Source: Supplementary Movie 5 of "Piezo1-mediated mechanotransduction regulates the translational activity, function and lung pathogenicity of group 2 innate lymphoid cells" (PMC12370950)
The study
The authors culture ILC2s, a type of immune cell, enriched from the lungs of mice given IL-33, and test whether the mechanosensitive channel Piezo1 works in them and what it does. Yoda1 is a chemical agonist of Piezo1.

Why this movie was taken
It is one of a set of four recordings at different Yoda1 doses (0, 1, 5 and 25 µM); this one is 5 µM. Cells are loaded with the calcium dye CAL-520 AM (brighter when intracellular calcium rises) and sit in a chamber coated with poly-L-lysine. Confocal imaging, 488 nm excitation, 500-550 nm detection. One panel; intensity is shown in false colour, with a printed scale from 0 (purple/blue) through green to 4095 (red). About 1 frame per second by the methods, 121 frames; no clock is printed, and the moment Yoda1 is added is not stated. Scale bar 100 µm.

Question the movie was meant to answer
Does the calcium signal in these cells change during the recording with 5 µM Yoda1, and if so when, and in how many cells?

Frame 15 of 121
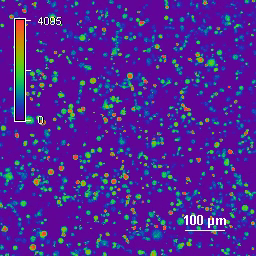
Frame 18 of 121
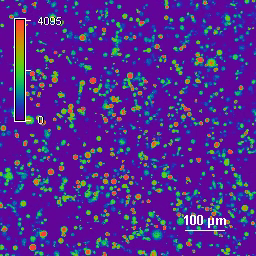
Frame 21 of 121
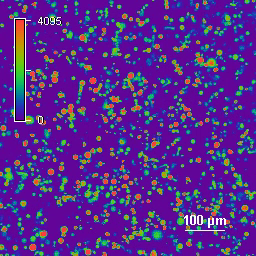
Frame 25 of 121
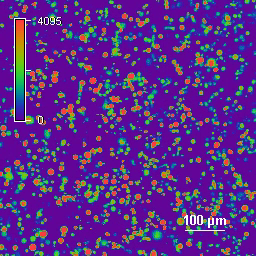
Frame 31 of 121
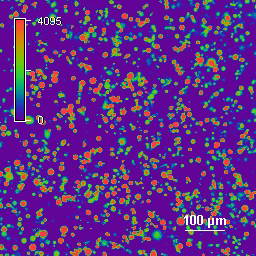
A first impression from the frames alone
Some of the fastest and strongest responders are newcomers with no baseline of their own. Seen: several large, crisp round cells are missing in frames 1-11. They are present by frame 14, some already at middle CAL-520 values, and are near or at the display limit by about frames 18-25. Cells that kept their place, such as the round cell in the chain in the lower middle of the close-up, reach the limit around frames 18-25. The large cell beside the scale bar, used in the notes as a steady reference, also has no clear counterpart before the disturbance. Inference: a lymphocyte carried in the fluid and landing on poly-L-lysine meets agonist, shear and new adhesion together. Yoda1 sensitises Piezo1 to tension, so these cells could be mechanically co-activated. Plainer causes are better focus, earlier contact with agonist in the moving fluid, or larger cells being brighter.

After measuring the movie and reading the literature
"Newcomer" cells were already there, just dim
Round immune cells that seemed to appear suddenly and light up when the drug arrived were, in nearly every case we could test (164 of 165 had signal or a cell-like peak in that spot beforehand), already present but too dim to notice.

What cannot be tested comes first: there is no raw stack, z-series, fluid-pulse control or slow-perfusion recording, and the supplementary images S1g,h would not open. The question here is only whether the bright round ILC2s were absent beforehand.

They were not. Enlarged crops show dim blue discs in frames 1-11 where red cells later stand. On the decoded intensity scale, all five candidates had signal before the disturbance. Two lower-left cells held near 690, over an empty background of 33, then climbed through about 1200 at frame 12 and 2700-3000 at frame 14. The cell beside the scale bar was at 778-798 throughout frames 1-10. The weakest, a diffuse disc, began at 141-171.

Across all 165 bright round cells, 162 had signal at their spot, 118 had a baseline peak within two pixels (13% at random), and one had neither, against 48% of random positions. The test can find missing cells: the 25 µM movie jumps at frame 12, and without registration 43 of 62 look new; with it, two do.

Several results go the other way. The field is disturbed at frames 11-12 (correlation 0.81). Thirty-six of 165 cells have no baseline peak within three pixels, and one brightens in a step; some may be replacements. Areas before and after differ for three of four tracked candidates. In the 0 µM movie five of 34 cells lack a baseline, so displacement does occur there, without a population rise. Crowding accounts for part: Movie 1, with little displacement, has 18 of 121 without a peak.

The speed claim also fails. Cells without a clear baseline peak reached half-maximum at frame 18 against 19 (p=0.62; strict version p=0.70; size-matched p=0.84). One low-baseline cut gave 17 against 19, p=0.048, uncorrected. Definite newcomers are too few to compare.

Best explanation (0.92): resting cells in the purple-blue part of the scale become visible as calcium rises. Their presence is seen; the perceptual cause and the time of Yoda1 arrival are inferred. Focus change remains possible for some cells. Shear acting through Piezo1 on T cells is published (PMC8904069), as is Yoda1's effect on mechanical sensitivity (PMC4456433), but this movie shows no such co-activation. The source paper already reports the population rise in Fig. 1f, and nothing new remains.

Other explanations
1) True newcomers co-activated by shear, landing and Yoda1. For: disturbance at frames 11-12; 36/165 unresolved; p=0.048 at one cut. Against: 1/165 with neither test met; no kinetic difference in four other comparisons; 0 µM movie shows displaced cells but no population rise; Movie 1 responds with little displacement. The tests the claim needs (fluid pulse alone then Yoda1, slow perfusion, raw stack) cannot be run. Probability 0.02.
2) Out-of-plane cells brought into focus. For: some faint, blurred baselines; areas differ before/after in 3 of 4 tracked candidates. Against: levels climb over many frames rather than stepping; not decidable without a z-stack. Main cause 0.04; contributor in some cells 0.15.
3) Cells nudged a few pixels, so the baseline is matched to the wrong spot. For: Movie 6's whole field jumps; unregistered, 43/62 look like newcomers, registered 2/62. Against: no global shift in Movie 5. Main cause 0.02; local contributor 0.3.
4) Larger cells respond faster. Against: half-time versus area rho 0.15, p=0.06, in the slower direction.

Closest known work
Nearest: PMC12370950 (source, opened): same cells, same Yoda1 calcium rise in Fig. 1f; it does not compare newcomers with stayers. Nothing new is left once the newcomers are shown to be dim residents.
PMC4456433 (opened, passages): Yoda1 changes Piezo1's sensitivity to mechanical force, the premise of the idea; HEK cells and bilayers, no landing lymphocytes.
PMC8904069 (opened, passages): shear enhances T cell activation through Piezo1; with CD3/CD28 antibodies, not Yoda1 or landing.
PMC4648442 (opened, passages): surface-coated non-adherent cells can rearrange under force; bears on the displacement artefact.
PMC8346046 (search listing only, a check, not opened): Yoda1 on native Piezo1 in leukaemia cells.

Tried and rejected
First colour-bar inversion overran the bar; redone, and quoted intensities and correlations are from the corrected version; only the registration shifts are from the first. First Movie 6 registration had the wrong sign and gave 64% newcomers; corrected to 2/62, which also shows the test can find missing baselines. The '>250' occupancy test alone is weak (48% of random positions pass), so peak and contrast tests were added (contrast >100: 99% of 168 against 38% random). My earlier statements that the candidates keep their size, and that no other movie has newcomers, were dropped after a check: areas differ in 3 of 4, and Movie 3 has 5/34. The p=0.048 cut was kept in the report but given little weight: one of several, uncorrected.

